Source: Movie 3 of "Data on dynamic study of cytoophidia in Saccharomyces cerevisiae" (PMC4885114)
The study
Cytoophidia are filamentous structures formed by certain proteins, many of them metabolic enzymes. The authors film living budding yeast in which one of six filament-forming proteins is fused to GFP, track the fluorescent structures and analyse their motion.

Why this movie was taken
It is the raw time lapse for one of the six proteins, Gcd2p (General Control Derepressed), in a strain from the yeast GFP clone collection. Cells were grown with shaking at 32 °C for 24 h to stationary stage, diluted in PBS and left as a single layer on a glass-bottom dish for 30 min before imaging at room temperature. Single panel, confocal, 63X objective; the grey signal is Gcd2p-GFP. Frames were recorded every 1.29 s for about 10 min; the printed clock runs from 0.00 to 601.14 s. The movie was cropped and compressed for publication. Scale bar 10 µm.

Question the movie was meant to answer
How, if at all, do the Gcd2p-GFP structures move in living cells over about 10 min?

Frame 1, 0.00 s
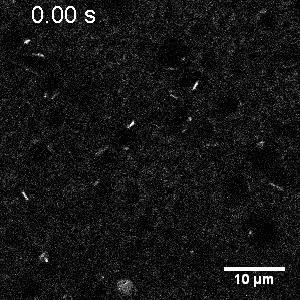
Gcd2p is the delta subunit of eIF2B, the exchange factor that reloads eIF2 with GTP so that initiator tRNA can reach the ribosome. In growing yeast, eIF2B works largely dispersed in the cytosol. In other work, starvation acidifies the cytosol and drives it into bundled filaments, which help shut translation down; about 57% of stationary-phase cells had them after three days (PMC7358136). These cells reached stationary phase and now sit in nutrient-free PBS, so assembly would be expected. The movie asks how the assembled structures move: tethered, carried along a track, or jostled by thermal motion in the cytoplasm.

At time zero, Gcd2p-GFP is already assembled, but only in a minority of this crowded layer: about twenty assemblies show, as short rods about 1–2 µm long and compact spots. The rods share no common axis. Spots may be small assemblies or rods seen end-on, and the fainter rods may be thinner or partly outside the confocal plane. Cell outlines are barely visible; the dark round areas a few micrometres wide, several with a rod at their edge, are probably vacuoles, which would confine rods to the remaining cytosol. One round body is diffusely bright with no clear rod, perhaps a cell with unassembled Gcd2p or an autofluorescent dying cell. A single frame cannot reveal motion.

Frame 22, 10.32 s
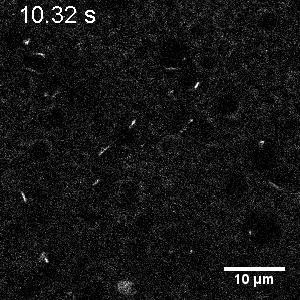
Over these ten seconds the Gcd2p-GFP assemblies mostly hold their place and orientation: the brightest rods shift by only about 0.2–0.3 µm and tilt slightly, without a shared direction or any run across a cell. A micron-long rod free in watery fluid would turn and wander much farther in this time, so something restrains them. Crowding between vacuole and plasma membrane, a tether, or the stiffer cytoplasm reported in starved yeast could each do this; the frames do not separate them. Nothing here suggests motor-driven transport.

Fainter assemblies change more, probably because they tilt or drift through the thin confocal plane rather than assemble or dissolve. Near the centre, two spots are now joined by a faint line about 2.5 µm long, so they may be parts of one rod, which adds to my earlier readings of spots. Nearby, an apparent change of angle is not rotation: two neighbouring structures were present, and the lower one has faded from view.

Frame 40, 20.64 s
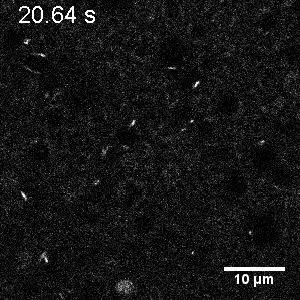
Gcd2p-GFP assemblies remain confined: over these ten seconds, the brightest rods jiggle and tilt by a few tenths of a micrometre around nearly fixed positions. Their displacement is not building up, which fits thermal jostling within a small space better than motor transport.

In the upper-left group, two slender filaments flank a dark area nearly 4 µm across and about 2 µm deep. The upper one arches over it, bulging by roughly 0.2–0.3 µm, while the lower one is straight. If that area is a vacuole, the filaments probably lie in the thin cytosol around it, which would limit their turning, though a tether remains possible. In other work, acute glucose starvation swells the yeast vacuole from about a quarter to two fifths of the cell, squeezing the cytosol (PMC4811765).

Fainter filaments lose and regain signal within seconds. Near the centre, one spot stays put while the line joining it to its neighbour disappears, returns and breaks again, so the pair could be one filament partly out of focus. The rod to its left looks blurred at any one instant, but over several seconds it keeps a length of about 2 µm and nearly the same angle, so it has not dissolved.

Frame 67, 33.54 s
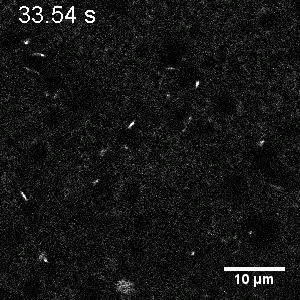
Gcd2p-GFP filaments are still swinging within small territories rather than travelling, but their freedom differs. The left-edge rod barely moves, while the bright upper-right rod turns from oblique to nearly upright, mostly in the last few seconds, with its centre hardly shifting. The bright central rod rocks back and forth, ending about 0.4 µm from where it was at 20.6 s and back at its starting position. Such uncoordinated tilting fits thermal motion under local constraint; different available space or attachment could explain the range.

The paired spots now look more like one filament: they turn together by about 20°, with signal intermittently linking them. The upper end moves about 0.6 µm while the lower end stays nearly in place. This could be a pivot, but tilting through the focal plane could mimic it.

To their left, the oblique rod that looked blurred persists throughout at about 2 µm long, so its patchy appearance reflects weak signal and small tilts rather than disassembly. In the upper-left group, the upper filament stays arched over the probable vacuole and the lower one straight.

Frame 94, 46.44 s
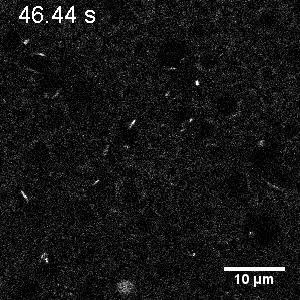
The clearest change is a Gcd2p-GFP filament left of centre rocking about its middle: it lies at a shallow slant around 37–39 s, then turns by nearly 30° toward upright by about 47 s, its visible centre shifting by about half a micrometre. It stays in view throughout, at 1.7–2.2 µm long, so its earlier patchiness was not disassembly. The turn takes about 8 s, far slower than a free micron-long rod would tumble in water, so it fits thermal rotation under drag or confinement. The filament lies at the margin of a faint dark area, perhaps a vacuole, that could limit it.

A spot below and left of the bright upper-right rod lengthens into a short rod several times, then shrinks again, suggesting that at least some spots are rods seen partly end-on. The paired-spot filament swings back about 10°, and the left-edge rod stays almost still. With neighbours moving independently and no assembly crossing a cell, nothing suggests directed transport or whole-layer drift.

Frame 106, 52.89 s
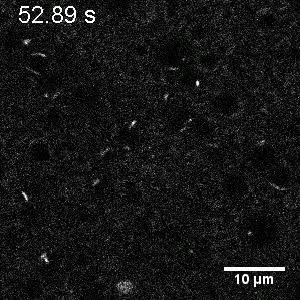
The Gcd2p-GFP filament left of centre reverses its swing: over about 5 s it turns back some 20°, to the slant it had before, while its centre shifts only about 0.3 µm. That reversal favours random rocking under restraint over steady rotation or motor-driven pulling.

The paired spots are joined by signal again, about 2.5 µm end to end, and tilt together by only a few degrees, which favours the single-filament reading.

Near the right edge, a thin filament dims around 49 s and brightens again at the same place, slightly bowed along the lower margin of a dark round area that is probably a vacuole. The upper filament of the upper-left group still arches over its own dark area by about 0.2 µm. Such bends, held across many scans and following the dark margins, fit filaments lying against a vacuole better than a scan artefact, although intrinsic curvature is possible. The bright upper-right rod stays upright, and no assembly leaves its territory.

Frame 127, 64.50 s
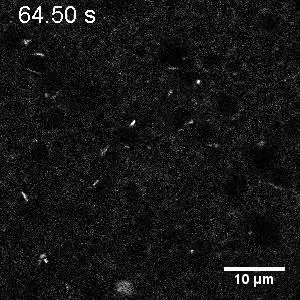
The Gcd2p-GFP assemblies keep rocking within restricted territories, but one moves farther than usual: the spot or short rod below and left of the bright upper-right rod shifts about 0.8 µm over roughly 9 s. It moves gradually, with no rapid run, along the flank of a small dark area that may be a vacuole, and stays roughly parallel to that margin. Slow diffusion through the thin cytosol there could do this, as could a tilting rod showing a different part in focus; one excursion cannot establish transport. Its bright neighbour contracts from an upright rod to a compact spot, probably by tipping toward end-on.

The right-edge filament fades to a faint trace and begins to recover at the same place, too dim around 60 s for its slight bow to be judged. The paired-spot filament rocks again, ending about 10–15° flatter.

At lower left, a bright assembly keeps the form of two arms in an inverted V, as it has from the start: either two touching rods or one kinked filament, lying beside a dark area that is probably a vacuole.

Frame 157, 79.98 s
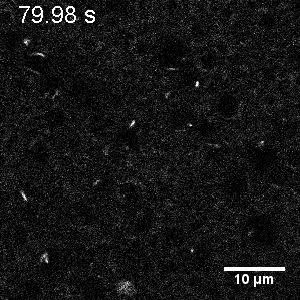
The Gcd2p-GFP assemblies keep fluctuating around restricted positions, and the one possible traveller turns back. The spot or short rod below and left of the bright upper-right rod returns about 0.6 µm toward where it set out within the first 5 s or so, then hovers there. An excursion that reverses fits diffusion in a confined pocket better than transport. Its bright neighbour lengthens again into a short upright rod by 67 s, supporting a tip toward end-on rather than shrinkage.

The paired-spot filament flattens by about 25° by 72 s, then swings partly back. Its upper end does most of the moving, about 0.8 µm, while the lower part turns nearly flat. The gap between them loses its linking signal during this swing, so one filament partly out of focus and two assemblies in the same pocket both remain possible.

The filament left of centre shortens and steepens to about 65° by 80 s, and the right-edge filament brightens around 70 s before dimming; both are probably tilting or shifting in depth. The upper-left filament is still arched over its dark area, and the two arms of the inverted V remain together.

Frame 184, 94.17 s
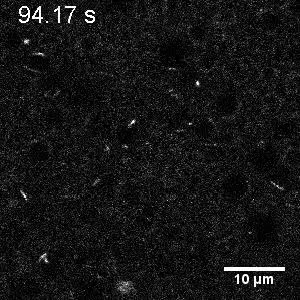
Gcd2p-GFP assemblies remain confined over these 14 s, and most changes look like tilting through focus. The filament left of centre shows this best: it turns from steep to fully upright by about 88 s, its visible length dropping to 1.3 µm and its centre shifting about 0.4 µm. The right-edge filament more than doubles its signal within about 2.6 s, over most of its 2 µm at once, dims around 90 s and brightens again at the same site and angle. A change over the whole length argues against regrowth from subunits. A compact spot near the bottom fades and drifts by a few tenths of a micrometre, but is still faintly present at 95 s.

Just below the probable vacuole beside the bright central rod, a short assembly stays in place throughout. The former traveller turns from steep through nearly flat to the opposite slope by about 95 s, its visible centre moving roughly 0.5–0.8 µm over the top of the dark area beneath it, as if following that margin; a second faint assembly just below makes this path uncertain. The inverted V keeps its two arms together, and the upper-left filament stays arched over its dark area.

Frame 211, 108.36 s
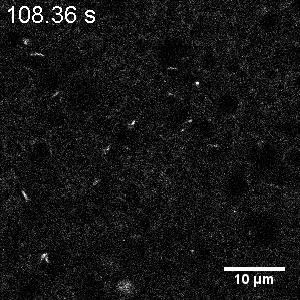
Gcd2p-GFP filaments are still rocking and tipping in place, without net assembly or disassembly. The filament left of centre leans back from upright to oblique by about 108–111 s and regains length, reversing its last swing. To its right, the short assembly below the probable vacuole stays put with little change in signal. The right-edge filament stays at its site and dims to less than half its signal by 108 s while remaining faintly visible along its length, so it is probably shifting in depth rather than shortening.

The paired-spot filament swings about 15° back toward upright, its upper end again moving more. The bright upper-right rod contracts to a round spot between about 103 and 108 s, probably tipping end-on again. The former traveller lies nearly flat, about 1.6 µm long, over the top of the dark area beneath it for most of this interval, roughly 0.7 µm from where it sat at 80 s, with no directed run. The inverted V remains together.

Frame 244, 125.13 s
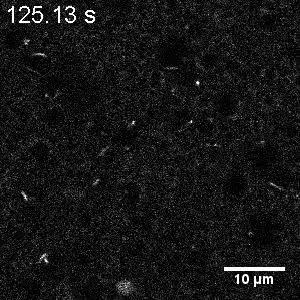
The Gcd2p-GFP filaments are still rocking and tipping through focus, with no net travel. The right-edge filament doubles its signal again within 2.6 s, over its full 2 µm and at the same site and angle, then stays bright to 125 s. Because it never fully vanished and brightens along its length, depth motion is far likelier than disassembly and rebuilding.

The paired-spot filament first steepens by about 10°, then flattens by roughly 20°. Its upper end stays bright and within about 0.4 µm, while the lower end moves at least as much and fades. That weakens my suggestion of a pivot near the lower end; both ends seem mobile, as expected for an untethered but confined rod.

The central rod lengthens to over 1 µm by 116 s, then shortens toward a spot. Its bright upper-right neighbour stays compact, only briefly elongating slightly, so it probably remains close to end-on. The former traveller draws out into a filament about 1.7–1.9 µm long that slopes down the far side of the dark area by 121 s, then shortens by 125 s. Its centre shifts only a few tenths of a micrometre, giving no sign of transport.

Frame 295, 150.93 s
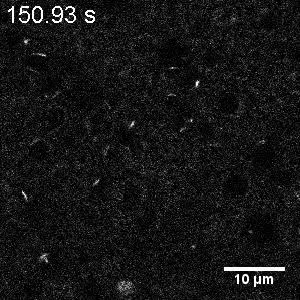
Turning along a curved margin is the main freedom the former traveller has among these Gcd2p-GFP filaments. It shortens to a spot by 129 s, is a short oblique rod on the near flank of the dark area to about 141 s, then lies nearly flat across its top, 1.6–1.7 µm long, by 146–151 s. Its angle changes with its place on that margin, as expected if it slides by Brownian motion in thin cytosol around a vacuole. A faint second structure just below it at about 141 s could contribute to the apparent turn. A tight lateral tether is unlikely, though a flexible one could allow it.

The filament left of centre also steepens overall, by about 25°, with a partial swing back near 142 s. The paired-spot filament steepens by about 10° by 134 s, then partly returns. Its upper end stays nearly still, but since both ends moved earlier, this does not establish an anchor.

The bright upper-right rod alternates between spot and short upright rod. The right-edge filament stays bright to about 144 s and is only a faint trace at the same site by 151 s, again consistent with moving through focus. The inverted V remains together.

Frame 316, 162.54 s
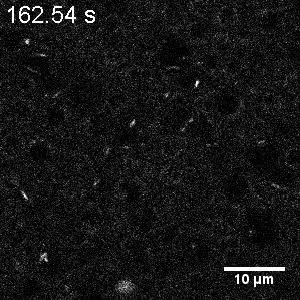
The Gcd2p-GFP filaments still wander only locally, and two near neighbours show how unequal their freedom is. The former traveller lies nearly flat until about 153.5 s, turns oblique by 156 s as its visible centre shifts roughly 0.6 µm back to the flank of the dark area, then stays put. The step is over too soon to suggest sustained transport and fits a small diffusive excursion, though tilt in depth may exaggerate the shift. By contrast, the thin filament above it, just beneath a large dark round area that is probably a vacuole, stays nearly flat and in place while its visible length varies. Confinement beside the vacuole could explain this, but so could attachment.

The paired-spot filament flattens by about 10° by 159 s, then steepens back, again reversing rather than turning steadily. The right-edge filament is faint until about 156 s, then recovers at its old site, about 2 µm long, and is still bright at 162 s, more evidence for passage through focus than rebuilding. The inverted V and left-edge rod hold still.

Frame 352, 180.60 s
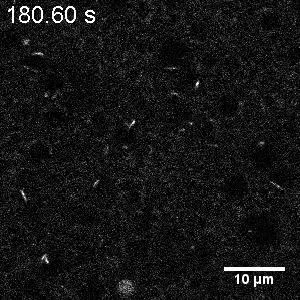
Gcd2p-GFP filaments keep diffusing and turning within small pockets of cytosol, and the former traveller makes the clearest move. It remains a spot or short rod until about 170 s. By 175 s it is a gently sloping filament about 1.5 µm long, centred roughly 1 µm to one side, and it then lies flat after drifting about 0.4 µm back. A step that partly reverses fits confined Brownian motion better than transport, and some of the shift may come from a tilting rod bringing a different part into focus.

The paired-spot filament holds its angle until about 170 s, then flattens by roughly 15° and stays flatter, its upper end dropping about 0.6 µm. The central rod lengthens, shortens and lengthens again in place, ending with a faint side arm that could be a bend, a second filament or scan distortion. The right-edge filament dims and returns at its old site, still about 2 µm long, while the inverted V and left-edge rod barely move.

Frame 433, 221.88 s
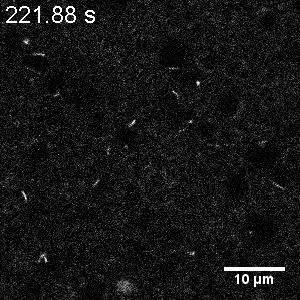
The main event is a Gcd2p-GFP filament left of centre swinging past upright: from a slant of about 45° at 204 s it stands upright by 212 s and still does at 219 s, its centre moving roughly 0.7 µm over the top of a dark area that is probably a vacuole. The orientation turns with position, as expected of a rod sliding in the thin cytosol around a vacuole, although a second filament entering focus is not excluded.

The former traveller behaves alike: it dims and blurs by about 195–200 s, then is clear again and sloping by 208 s, steepens, and ends roughly 40° from its starting angle, with its centre within about half a micrometre. This supports slow, confined diffusion over transport.

The paired-spot filament loses its lower part at times, then reappears a few micrometres long and somewhat steeper. The central rod's side arm is gone by 187 s, making a lasting branch unlikely. A spot near the bottom moves about 1 µm between about 204 and 219 s, back to the place it held in the first minute, and is briefly elongated; drift or tilt could explain it. The right-edge filament and left-edge rod barely move, and the inverted V stays together.

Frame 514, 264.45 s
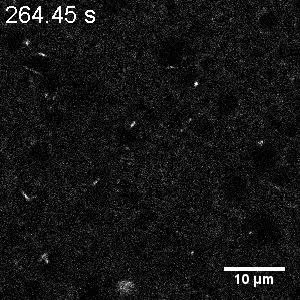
The Gcd2p-GFP filaments remain confined over these 42 s, but the one left of centre completes a lasting change: by 227–235 s it leans the opposite way from its first-minute slant, its centre now about 1.5 µm from where it began, and it holds that pose to about 258 s before fading. It moved over the top of a dark area, probably a vacuole, in steps that included near-upright poses, so slow sliding around that margin fits better than a run along a track.

The former traveller keeps its oblique tilt to about 237 s, dims, returns almost flat by 250 s and is nearly lost by 264 s. Its visible centre shifts little while it can be followed. The bright upper-right rod lengthens upright, leans by 258 s, then contracts to a spot, probably tipping end-on again.

The right-edge filament dims after about 242 s without leaving its site, while the lower upper-left filament comes into view by 229 s. Such opposite changes favour exchange through focus over general disassembly or uniform bleaching. The paired-spot filament steepens by roughly 10–15° in the last 6 s.

The left-edge rod shows a faint hook at its lower end at 264 s, where a faint side spot has flickered before, so a small second assembly is likelier than scan distortion. The bottom assembly draws out flat near 255 s, then is a spot again.

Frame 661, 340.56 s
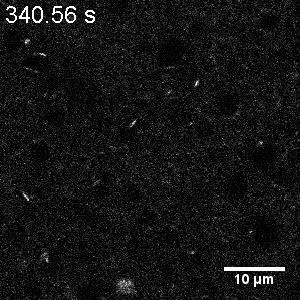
Over these 76 s the Gcd2p-GFP filaments keep turning within the same pockets of cytosol, with no net transport. The former traveller returns by about 275 s as a thin, gently sloping filament, dims and is seen again, then between 316 and 328 s swings through flat to the opposite slant, its visible centre staying within about 1 µm. Loss followed by return at the same site fits turning through focus better than dissolving and regrowing. The filament left of centre likewise disappears around 270–290 s, shows near 297 s and again from about 328 s, each time with the slant it had reached by 258 s.

The paired-spot filament flattens by about 15–20° by 302 s, steepens by about 320 s, then flattens again before its lower part fades. These repeated reversals still look like thermal rocking rather than pulling. The bright upper-right rod goes from spot to upright rod, then leans, while the right-edge filament is clear to about 312 s and then dims to a trace.

The left-edge rod's hook is lost at 277 s, but a spot beside its lower end returns by about 295 s and is present most of the time afterwards. It is probably a small second assembly in the same cell, or the out-of-plane end of a bent filament. The round diffuse body still shows no filament.

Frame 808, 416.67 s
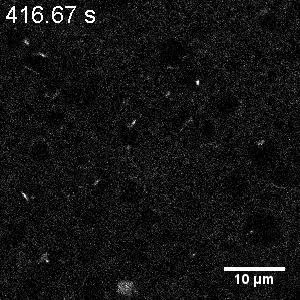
The Gcd2p-GFP filaments remain in their pockets of cytosol, with no assembly crossing a cell in these 76 s, but one pocket holds more than a single spot. Where the former traveller sits, an upright assembly on the flank of the dark area and a shorter, flatter one lie about 1.4 µm apart, clearest from about 373 to 404 s. Two assemblies alternating in focus could mimic parts of one rod's turning and shifting, although one kinked or partly focused filament is also possible.

The filament left of centre is in view with its newer slant to about 366 s, then fades and is hardly seen for the rest of the interval. The paired-spot filament is fragmentary and flattened around 375 s, then steepens and is linked again by about 399 s, showing about 2.8 µm of its length by 417 s. A full-length return supports passage through focus over disassembly.

The right-edge filament, nearly lost from about 361 to 387 s, likewise reappears at its old site by 391 s. The bright upper-right rod goes from rod to spot, lengthens upright at 404 s, then contracts again, probably still tipping in depth. The left-edge rod barely moves, keeping a small spot beside its lower end.

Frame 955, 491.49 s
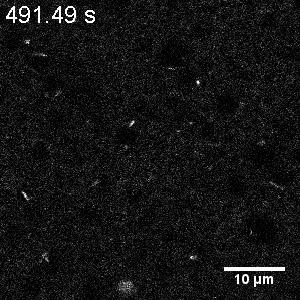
Over these 75 s the Gcd2p-GFP filaments keep rocking in their own pockets of cytosol, and none crosses a cell. The paired-spot filament shows this best. It flattens by roughly 25–30° by 425–430 s and stays so to about 446 s, is steep again from about 451 to 477 s, then flattens once more, showing as two spots about 2.4 µm apart. The upper end moves most, about 0.8 µm, while the lower part turns and shifts along with it. The two ends move in step around the margin of a dark area, probably a vacuole, which fits one bowed filament sliding there, or two linked assemblies, better than a permanent anchor at either end.

In the former traveller's pocket, an upright rod on the flank of the dark area at 425–441 s gives way to a gently sloping, then flat, filament over its top by 466–471 s, then nothing after about 480 s. One sliding rod or two alternating assemblies would both fit.

The filament left of centre reappears at 459–475 s with its newer slant. The right-edge filament dims around 454 s and recovers at its old site, about 2 µm long. The lower upper-left filament dims as the bottom spot brightens into a short, flat rod, again suggesting exchange through focus. The central and left-edge rods barely move.

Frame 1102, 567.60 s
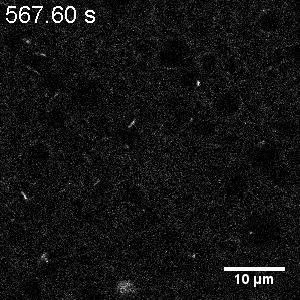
The Gcd2p-GFP filaments are still rocking in their pockets of cytosol, with no directed run by any of them in these 76 s. The bright upper-right rod goes from a spot to an oblique rod by 530 s, then shortens to a near-upright rod by 568 s, its centre moving only a few tenths of a micrometre. The filament left of centre is a faint trace at about 513–537 s, still with its newer slant, and is out of sight from about 544 s, while the short oblique rod below it stays put with steady signal.

The paired-spot filament is seen only in parts until about 549 s, when it steepens and links up again. Its upper end finishes about 0.5 µm from where it began, further weakening the idea of a permanent anchor there. In the former traveller's pocket, a filament lies flat over the top of the dark area at about 497–513 s, turns oblique near 519 s and is gone from about 528 s to the end of the interval, which still fits either one turning rod or two alternating assemblies.

The right-edge filament fades, shows again near its old site at 543 s, then dims to a trace. The central rod stays bright and the lower upper-left filament returns, so general disassembly is unlikely, though some bleaching is possible.

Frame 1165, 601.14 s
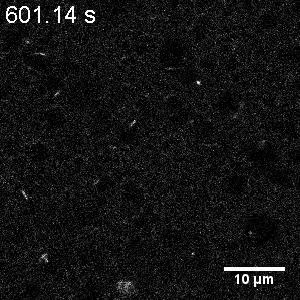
The Gcd2p-GFP filaments end the movie as they spent it, rocking and tipping within small pockets of cytosol. The bright upper-right rod ends as a spot, its centre almost fixed. The paired-spot filament shows about 2.5 µm of its length at 574 s and again near 591–596 s, then almost fades. In the former traveller's pocket, an oblique rod appears by 584 s and dims by 600 s. The filament left of centre returns by 583 s, still in its newer pose, and the right-edge filament brightens at its old site near 595 s. The inverted V and left-edge rod hold their places.

Over ten minutes, no followed filament makes a sustained run or crosses a cell, so Gcd2p filaments behave like stable, locally confined rods moved mainly by thermal agitation. The most mobile ones turn as they shift along the margins of dark areas, so thin cytosol around a vacuole probably guides them. Most neighbouring cells carry faint diffuse signal and no filament, whereas cells with a sharp filament mostly have one large dark vacuole and cytosol no brighter than the medium. That could mean filaments have taken up their soluble Gcd2p, but autofluorescence could contribute. Flexible tethers or stiff starved cytoplasm remain possible, and without energy depletion, active stirring cannot be excluded.

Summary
Gcd2p, a subunit of the translation factor eIF2B, forms filaments in starved yeast; in other work, cytosolic acidification triggers this assembly and it helps shut translation down (PMC7358136). Here the rods and spots already exist at 0 s, in roughly a fifth of the cells, so the movie shows their upkeep and motion, not their birth. Over ten minutes the filaments rock, turn and tip through the thin confocal plane while staying in small territories. The filament left of centre rocks back and forth by 53 s, then swings past upright and over a probable vacuole between about 204 and 235 s, moving about 1.5 µm from its first-minute position and keeping the new slant whenever seen afterwards. The right-edge filament dims and brightens over its whole length at one site (83, 110, 391 s), which favours depth motion over rebuilding. One assembly shifts about 0.8 µm between about 55 and 64 s and returns by 69 s; a second assembly in that pocket, clearest at 373–404 s, may explain some of its later changes. At 601 s the left-edge rod, central rod and inverted V are still in place. Signal is dimmer overall, probably from bleaching, with no sign of general disassembly.

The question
The movie answers partly. The Gcd2p-GFP filaments do move, mainly by rotating and jittering locally. For the central and left-edge rods, displacement stops growing after roughly 5–20 s; between the first and last half minute they differ by less than 0.1 and about 0.2 µm. The bright upper-right rod differs by about 0.5 µm, having tipped upright in the first minute. Reversing swings (47–52 s), the returned excursion (55–69 s) and these plateaus fit confined thermal motion, and I saw no sustained run or crossing of a cell. Clips of another filament, Glt1p, from the same study span a similar range: one barely moves in ten minutes, another wanders just under 2 µm in about half a minute. The cause stays open: crowding by vacuoles, flexible tethers, stiff cytoplasm or active stirring could all contribute. Motion in depth is hidden, and no energy-depleted or cytoskeleton-disrupted cells are shown for comparison.

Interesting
1. Vacuoles may guide the filaments. The upper-left filament stays arched over a dark area throughout, and the former traveller and the filament left of centre change angle with their place on such a margin, as if sliding around it. The paired-spot ends also move in step around one. The pattern is fairly certain, the identity of the dark areas less so. In other work, glucose starvation swells the vacuole and squeezes the cytosol (PMC4811765). Co-image a vacuole membrane dye and Gcd2p-GFP in 3D, then alter vacuole size.

2. Cells seem to split into two states. Most show faint diffuse signal, often several small vacuoles and no filament; cells with a sharp filament mostly have one large vacuole and cytosol no brighter than the medium. Filaments may have taken up the soluble Gcd2p, or these cells may differ in age, energy or pH. Filament-free cells of the Glt1p strain also glow faintly, so autofluorescence could contribute. An untagged control, a pH sensor and a translation assay would test this. One round body, far brighter than any diffuse cell and without a filament, may be a dying cell; a viability dye would tell.

3. The inverted V keeps two arms together from the start to the end, and the left-edge rod has a small companion spot at its lower end, steady after about 290 s. Each could be one kinked filament, linked filaments or two sharing a tight pocket. Their persistence is clear, their structure is not. Super-resolution or correlative electron microscopy would separate these.

